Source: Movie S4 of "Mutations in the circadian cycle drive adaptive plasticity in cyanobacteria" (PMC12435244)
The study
The authors grew the cyanobacterium Synechococcus elongatus PCC 7942 for many generations under continuous strong light, high temperature and high CO2, sequenced the evolved strain, put its mutations one by one into the wild type, and tested growth, metabolism and circadian gene expression.

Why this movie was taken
It is one of four time-lapses (wild type, evolved strain, two single mutants) of the same reporter. This one shows the ParoK mutant, which carries a single base change (C to T) in the promoter of aroK, the shikimate kinase gene. The reporter is a yellow fluorescent protein (YFP-LVA) driven by the promoter of sigC, a gene used as a readout of the circadian clock. YFP is presumably the green/yellow signal; the red signal is not explained in the text, and is possibly the cells' own pigment fluorescence. Cells were synchronised for 72 h in light-dark cycles, then filmed in continuous light (60 µmol photons m−2 s−1, 30 °C, atmospheric CO2). Single panel; printed clock 0 to 70.50 h, about 0.75 h per frame. Scale bar 10 µm.

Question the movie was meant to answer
How does sigC promoter activity in single cells behave over about three days of constant light in this mutant?

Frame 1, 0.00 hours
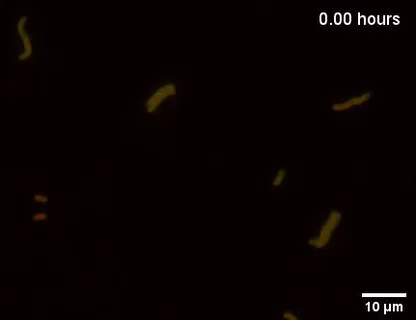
These *Synechococcus* cells each carry their own circadian clock, the proteins KaiA, KaiB and KaiC. KaiC gains and loses phosphate over about 24 h, and from earlier work SasA and CikA pass that rhythm to the transcription factor RpaA, which sets daily waves of gene expression. The sigC promoter, which drives a sigma factor gene, serves here as a readout of those waves. The LVA tag sends YFP to proteases, so the signal can fall when the promoter quiets instead of only accumulating; dilution by growth also lowers it. The mutation lies in the promoter of aroK, whose kinase acts in the shikimate pathway toward aromatic amino acids, so any effect on the clock output would probably be indirect. After light-dark entrainment, constant light removes the external cue, and rhythm that persists must come from within the cells.

At the start, the founders are scattered as single rods about 3 µm long and as short chains or side-by-side groups, probably recent sisters. Most show dim YFP over a second signal that is probably photosynthetic pigment, so the promoter seems weakly active. Two neighbouring single rods have less YFP relative to that second signal, so expression already differs between cells. One frame cannot give the phase.

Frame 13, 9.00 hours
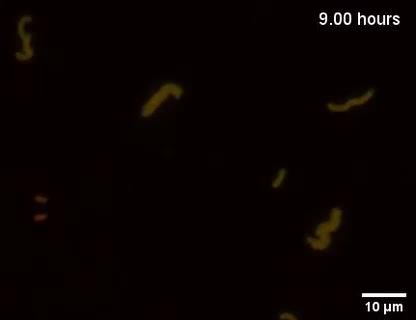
The cells are growing steadily, with sigC promoter output still low and no clear rise or fall over these 9 h. The right-hand chain lengthens by about 40%, and the larger groups gain about half their area, a doubling time near 15 h. In the chain at the upper left and the group at the lower right, elongation turns into bending: sisters still touching end to end push against each other, and friction with the surface probably makes them buckle. YFP stays about as dim as at the start despite this growth, so if LVA-tagged YFP turns over as intended, its production must roughly match degradation plus dilution. That would fit a broad trough of the clock-driven rhythm, but steady weak expression would look the same this early.

The two low-YFP rods do not visibly grow. Their weak reporter may therefore reflect dormancy or damage rather than a different clock phase, making them poor evidence for variation in the clock.

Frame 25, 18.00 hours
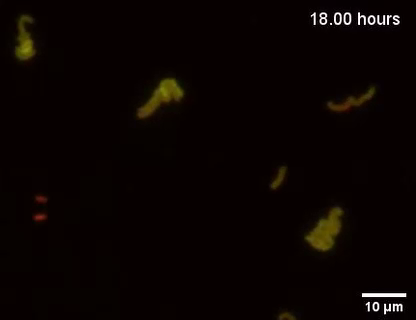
The sigC promoter is switching on, but unevenly and not in step. YFP stays low until about 13 to 15 h, then climbs in the three largest groups, fastest in the folded end of the upper-left group and the bent end of the central one. YFP rises relative to the presumed pigment signal there, so crowding or stacking of cells alone does not explain it. This supports the earlier reading of a trough, with the clock output probably now rising, though one rise does not yet show a rhythm.

The single rod runs ahead of these groups: its YFP rises only by about a quarter, peaks at about 14 to 16 h and is already falling by 18 h, so it makes a weak, early pulse. The central group's straight arm brightens less, and the right-hand chain grows more slowly while its middle loses YFP relative to pigment. In earlier films of this species, lineages stayed synchronised in some movies and fell out of step in others (PMC5199125), so clock phase, growth or metabolic state could each underlie these differences.

The two non-growing rods become more pigment-dominated mainly because their pigment signal climbs by half or more. YFP falls slightly in the upper rod and hardly changes in the lower one, so little reporter is being lost.

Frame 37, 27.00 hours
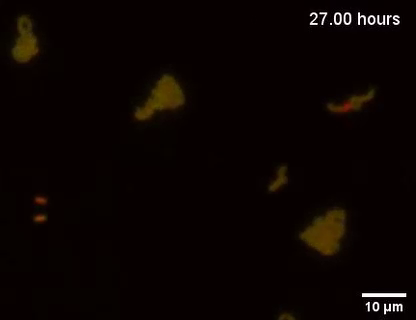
The sigC promoter now quiets in the large microcolonies, completing the first visible pulse. YFP peaks at about 19 to 21 h in the lower-right and upper-left groups, then sinks back by 24 to 25.5 h. The lower-right group dims within about 3 h while its area grows only modestly, so dilution alone is unlikely; proteases probably clear YFP-LVA as synthesis drops. A clock-driven peak fits, but only a second one, near 43 to 45 h if the period is about 24 h, would show rhythm.

Timing differs even within one group: the central group's bent end fades first, while its neck stays bright until about 24 h. Local growth or lineage differences could explain this lag.

The groups fold into compact patches, and the single rod kinks, probably after dividing. The two non-growing rods regain YFP relative to pigment, especially the lower one, so my dormancy-or-damage reading was too firm, although pigment loss could contribute. The right-hand chain's middle becomes still more pigment-dominated, perhaps a stressed cell.

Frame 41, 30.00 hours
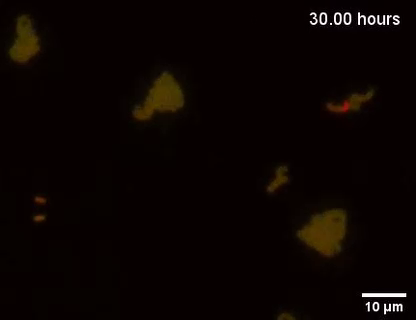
The sigC promoter stays in its second low phase: YFP in the large microcolonies settles at a dim level after the pulse, with no new rise. Synthesis is probably now low enough that protease removal and growth dilution keep pace with it, as in the first 9 h. Both YFP and the presumed pigment signal weaken by about a tenth over this interval, and their ratio barely moves. A change shared by both signals is more likely optical than biological, so it says nothing about the promoter.

Growth continues while expression is low, so weak YFP here does not mean inactive cells. The upper-left group's loop nearly closes as its cells fill the gap, and the small lineage from the single rod buckles further.

The two non-growing rods lose about a fifth of their pigment signal but little YFP, so their earlier YFP gain stops rising without being undone. In the right-hand chain, the pigment-dominated middle persists and the adjoining left arm now also loses YFP relative to pigment, perhaps because stress affects several related cells.

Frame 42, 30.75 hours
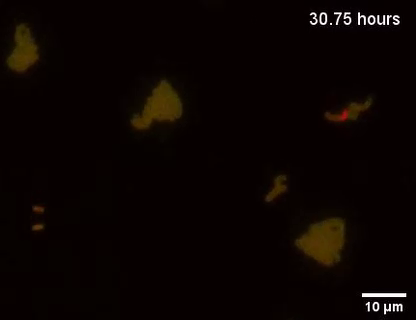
The sigC promoter output does not visibly change over these 45 minutes. YFP stays dim and even across the three large microcolonies, the small lineage from the single rod and the right-hand chain, so the cells remain in the low phase that followed the first pulse. This is consistent with weak synthesis still balancing proteolysis and dilution, but the interval is too short to tell a true trough from a very slow drift. Growth is also too small to resolve: the colonies keep their outlines, and the small gap inside the lower-right colony stays open. All groups shift together, which is stage drift and not cell motility.

The pigment-dominated middle of the right-hand chain persists beside cells that keep their YFP, so its unusual state remains local. The two isolated rods still show no growth.

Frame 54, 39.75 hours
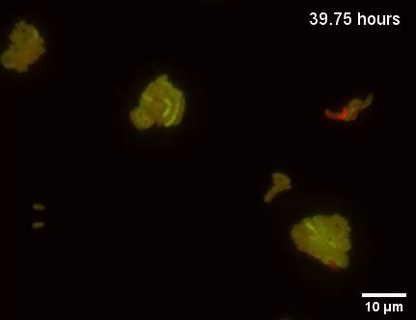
The sigC promoter is switching on a second time in the large microcolonies. YFP stays low until about 35 h, rises faintly by 36 h in the central and lower-right colonies, then climbs faster to 39.75 h. The first rise began at 13 to 15 h, so this onset follows roughly a day later without any external cue, supporting a clock-driven rhythm in this mutant; the second peak has yet to appear.

The rise is uneven: curved files of cells in the central colony and streaks in the lower-right one lead, while the upper-left colony lags. The small lineage again starts early, from about 33 to 34 h, but weakly, gaining only about a third in YFP. Its reporter therefore works, and its output is low rather than absent. End-to-end files are probably close relatives, so inherited cell state may set how strongly they express. Stacking alone should raise pigment too, yet YFP gains relative to it.

Growth closes most of the lower-right colony's gap, while a pigment-dominated patch appears at its edge from about 33.75 h. The right-hand chain's left arm becomes more pigment-dominated, though cells beside it gain a little YFP from about 38 h. The two non-growing rods lose mostly pigment signal, so their YFP-weighted look is not promoter activation.

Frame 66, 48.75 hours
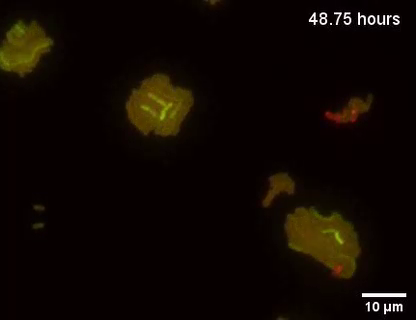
The sigC promoter completes its second pulse, so the large microcolonies now show the rhythm predicted earlier. YFP peaks at about 42 h in the central colony, 43 to 44 h in the lower-right one and 45 h in the upper-left one. Compared with the first peak at 19 to 21 h, this gives a period of roughly 24 h in constant light, consistent with a running Kai clock in this mutant. Most of the lower-right colony dims within about 4 h, too fast for its modest growth to dilute the reporter, so proteolysis of YFP-LVA after synthesis drops is likely.

Cells peak at different times, in files. The central colony's outer curved files fade by about 43 to 44 h, while inner files are still bright at 48.75 h. My earlier idea that inherited state sets only expression strength therefore looks too narrow: lineages probably also differ in timing, through clock phase or downstream steps.

The small lineage grows about as fast as the large colonies, adding roughly 40% in area. It also completes a second weak pulse, peaking at about 41 to 42 h, when a file at its broad end brightens, and sinking back by about 46 h. That follows its first weak peak by about 26 h, so it probably keeps a rhythm at low amplitude. The pigment-dominated arm of the right-hand chain becomes patchy, perhaps from deteriorating cells, and the two rods remain inert.

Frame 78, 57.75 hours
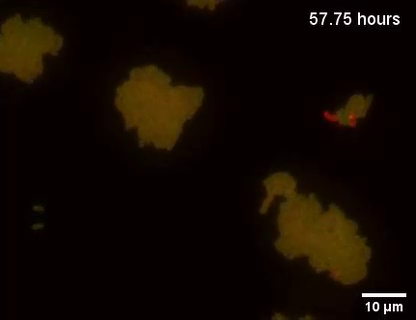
The last cells to peak now switch the sigC promoter off, and the large microcolonies enter their third low phase. The lower-right colony's bright file is lost by 51.75 h, and the upper-left colony's files mostly fade by then too. The central colony's inner files stay bright to 51.75 h, when an adjoining file toward the edge has also brightened, but are nearly gone by 54.75 h. Growth is slight over those 3 h, so proteolysis after synthesis stops again explains the loss better than dilution.

Fading in the central colony is now spread over about 10 h, more than in the first pulse. Lineages may therefore be drifting apart in clock phase, though delayed downstream output remains possible.

Growth continues at low expression: the central colony gains more than half its area, and the lower-right colony expands into contact with the small lineage, which stays dim after its weak, early second pulse. The right-hand group's pigment-dominated arm persists while its other cells become more YFP-weighted without brightening. The two rods remain inert.

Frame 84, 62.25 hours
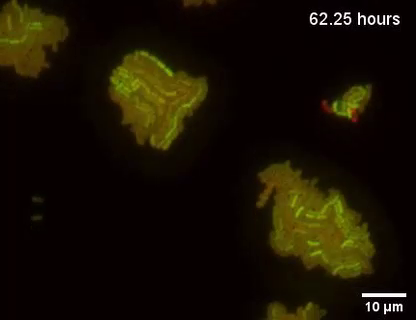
The sigC promoter switches on a third time. YFP first rises faintly at 58.5 to 59.25 h, in a few cells of the lower-right colony and a file on the central colony's edge, then spreads through both by 61.5 h, with the upper-left colony again lagging. Onsets near 13 to 15, 35 to 37 and now 58.5 to 60 h keep roughly daily spacing, strengthening the case for a self-sustained clock in this mutant.

Bright cells and files lie directly against dim ones, so neighbours do not share a common expression level. This fits cell-autonomous clocks whose timing or output strength differs between lineages, although sharper focus at 62.25 h exaggerates the contrast.

The right-hand group now pulses clearly, beside its pigment-dominated cells, so its healthier members probably retain a working clock. The small lineage stays dim despite touching a pulsing colony, making an inherited or physiological difference more likely than local conditions. The two rods remain inert.

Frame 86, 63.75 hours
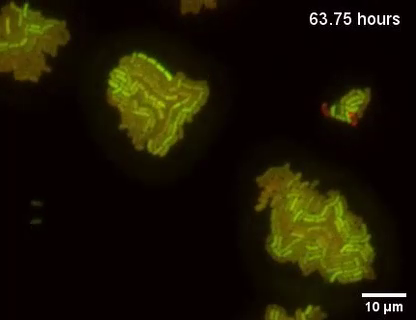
The third sigC pulse is spreading by recruitment: more cells switch the promoter on while those already bright stay bright or brighten further. In the lower-right colony, files along its left flank and cells on its right side, dim at 62.25 h, gain YFP by 63.00 h and more by 63.75 h. The central colony's upper-edge file and left cluster strengthen, and inner files follow. Growth over 1.5 h is too small to explain this, so YFP synthesis must be outpacing proteolysis in these cells.

Staggered recruitment favours lineages differing in onset time over a fixed difference in output strength alone, though cells between the files remain dim and could simply be weak expressers. Whether this reflects clock phase or downstream transcription cannot be told from one reporter.

Activation reaches cells near the junction with the small lineage, but most of that lineage stays dim, so its weak output persists. The upper-left colony still lags, with YFP rising only in its upper files, and the two rods remain inert.

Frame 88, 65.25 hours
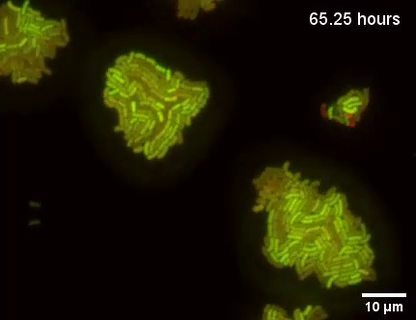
The third sigC pulse is now reaching most of the lower-right colony, while some early cells in the central colony already pass their peak. In the lower-right colony, cells between the bright files gain YFP by 64.50 h and more by 65.25 h, especially through the middle and lower left. This weakens my earlier alternative that these in-between cells are simply weak expressers: many were late.

The central colony's upper-edge file dims cell by cell, leaving mainly its inner end bright, while lower and inner files brighten. Opposite changes within one colony cannot come from focus or illumination alone, and so support staggered timing, through clock phase or downstream output. Proteases probably clear YFP-LVA as synthesis falls in that file.

The upper-left colony catches up as activation spreads into its right side, though its lower part remains dim. In the right-hand group, inner rods stay bright while cells beside the pigment-dominated ones fade. Most of the small lineage and the two rods remain unresponsive.

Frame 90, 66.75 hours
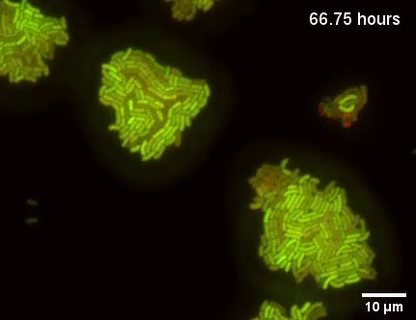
The third sigC pulse nears its maximum in the large colonies, with late cells still switching on as early ones switch off. In the lower-right colony, YFP strengthens in the lower-left and upper-left clusters and at the top of the left-flank file, while bright files through the middle and upper right soften. A maximum around now would fall about 23 to 24 h after the second, though the colony-wide decline that would fix the peak has not begun.

In the central colony, the upper-edge file loses its last bright cell as left and lower clusters brighten. The upper-left colony's lower part, previously dim, now gains YFP, so those cells were late and not silent.

In the right-hand group, YFP drops in 45 minutes in the cell beside the pigment-dominated arm, then the inner rods weaken; growth is far too slow to dilute it, so proteolysis is likely. A couple of cells at the small lineage's tip brighten, but its core stays dim, and the two rods remain inert.

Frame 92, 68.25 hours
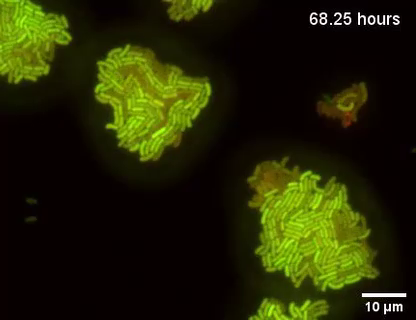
The third sigC pulse holds near its maximum across the large colonies while early cells drop out and late ones join. In the lower-right colony, right-flank cells bright at 66.75 h fade into a dim patch by 68.25 h, while middle files and the topmost rods brighten. Cells in this region were among those switching on near 63 h; if they are the same cells, early onset followed by early shutdown fits a shifted pulse better than merely stronger output. Slight growth cannot dilute YFP this quickly, so proteolysis after synthesis drops remains likely.

The upper-left colony catches up as YFP spreads through its left side and lower edge. In the central colony, the upper-edge region now sits dim while upper-left and lower files stay bright, keeping its lineages out of step.

The right-hand group's inner rods continue to fade. The small lineage's tip cells lose their brief YFP gain, so a few members can pulse weakly although its core remains dim. The two rods stay inert.

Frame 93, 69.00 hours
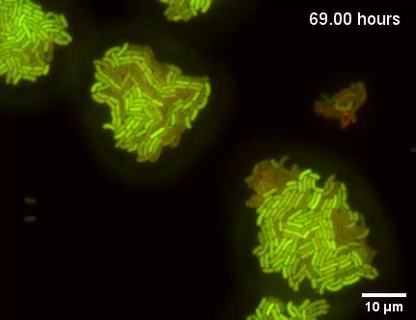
The central colony now leads the way out of the third sigC pulse. On its lower-right flank, a block of side-by-side rods that was bright at 68.25 h loses most of its YFP in 45 minutes, while a few neighbours in the same block stay bright. Cells at its upper-left corner also dim, yet the core and left-flank file hold. The dimmed cells remain in place with their presumed pigment signal, so they have neither been lost nor drifted out of focus. Growth cannot dilute YFP this fast, so proteases are probably clearing it after synthesis stops, although display contrast may exaggerate the drop.

Adjacent rods, probably close relatives, are now out of step, so timing or output can also differ between individual cells, not only between lineages.

The lower-right colony's dim right-flank patch spreads while most of its other cells stay near maximum, and the upper-left colony remains bright. The right-hand group's inner rods are nearly back to low expression. The small lineage stays dim and the two rods inert.

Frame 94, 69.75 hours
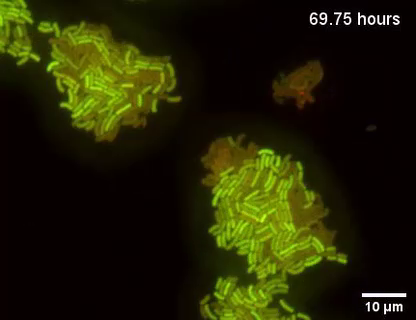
The lower-right colony now begins to leave the third sigC pulse, joining the central colony. The side-by-side rods bordering its dim right flank lose YFP, as do several interior cells below the small lineage, while the topmost rods and the lower-right file stay bright. Because dimming is selective, a focus or exposure change cannot explain all of it; synthesis has probably stopped in these cells, letting proteases clear YFP-LVA. A maximum at about 67 to 69 h, against 43 to 44 h for the second, keeps the period near 24 h.

The central colony's lower block fades further, though scattered core rods hold, and the right-hand group's inner rods reach low expression.

Rods now protrude from the edges of the central and lower-right colonies, and a few lie in the gap beside the upper-left one. Growth is too slow for this, so the stage jump probably came with a mechanical disturbance. The two inert rods have left the field.

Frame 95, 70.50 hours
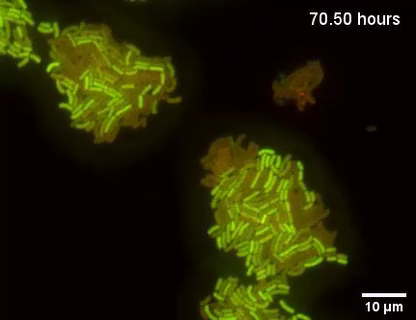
The third sigC pulse is now falling across the lower-right colony as well as the central one, as more cells stop making reporter. In the lower-right colony, YFP drops along the left flank, between the central files and in the curved rods at the lower edge, while the topmost rods and lower-right file stay bright. In the central colony, the left-flank and core files thin to scattered bright rods. The dimmed cells keep their place and presumed pigment signal, so proteolysis after synthesis drops remains the likeliest cause. The upper-left colony still holds most of its YFP.

The movie ends before the third trough, but three pulses peaking about 24 h apart show that this mutant's sigC rhythm persists without an external cue. Neighbours fall out of step by hours, through clock phase or downstream output; whether the aroK mutation contributes requires comparison with wild type. The small lineage remains dim.

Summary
Each *Synechococcus* cell probably runs its own KaiABC clock, which from other work acts through RpaA to set daily transcription. Here the sigC promoter drives YFP-LVA, whose signal depends on synthesis against proteolysis and growth dilution. After light-dark entrainment, the ParoK founders grew from single rods and short chains into packed microcolonies over 70.5 h of constant light, the large ones doubling in area about every 15 to 20 h. In these colonies, promoter output was low at first, rose from 13 to 15 h and peaked at about 19 to 21 h. It was low again by 24 to 25.5 h, then peaked at about 42 to 46 h and again at about 67 to 69 h, after a trough near 55 to 58 h. Growth continued through the low phases, so weak YFP did not mean inactive cells. Signal often fell within hours, faster than growth could dilute it, so proteases probably cleared the reporter. Cells and files peaked hours apart. Two isolated rods never grew, and a small lineage grew well but pulsed weakly and early.

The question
In most cells of the large microcolonies, sigC promoter activity rises and falls with a period near 24 h through three pulses, without an external cue, so the ParoK mutant keeps a circadian output. Neighbours are staggered by hours, and some lineages respond weakly. The movie answers the rhythm question clearly at colony level, but only partly for single cells, because cells are hard to resolve before about 62 h and were not tracked. Frames at 30.00 and 57.75 h show troughs; 66.75 h is near the third maximum and 70.50 h shows its uneven decline. The third trough is not reached, and sharper late focus prevents amplitude comparison. In the companion wild-type movie, the same reporter peaks near 16, 41 and 66 h, also with bright files beside dim ones. Neither the rhythm nor the staggering therefore needs the mutation, and a small timing difference between single movies is not evidence for an effect.

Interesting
1. Cells shut off out of step: at 70.50 h bright rods lie against dim ones, and the spread seemed wider in the second pulse than the first. This could mean clock phases drifting apart, or noise downstream of the clock; in earlier work, sigC-related reporters also fell out of step between cells in some movies (PMC5199125). Staggering is clear; its cause and growth are uncertain. Track lineages with sigC and kaiBC reporters in wild type and ParoK.

2. The lineage founded by one rod pulses weakly at about 15 and 41 h, ahead of its neighbours the first time by about 4 to 5 h and the second by about 1 to 4 h. Its third pulse cannot be judged, because light from the colony it touches leaks over it. Its reporter works, so low promoter output or a shifted clock is likelier than a lost reporter. The weak, early pulses are clear; the cause is a guess. Recover and sequence it, and add a second clock reporter.

3. The right-hand group's pigment-dominated cells persist beside relatives that pulsed strongly in the third cycle. Local stress or damage is possible, with moderate confidence at best, since that signal's identity is unconfirmed. Combine pigment spectra, a viability stain and single-cell growth measurements.

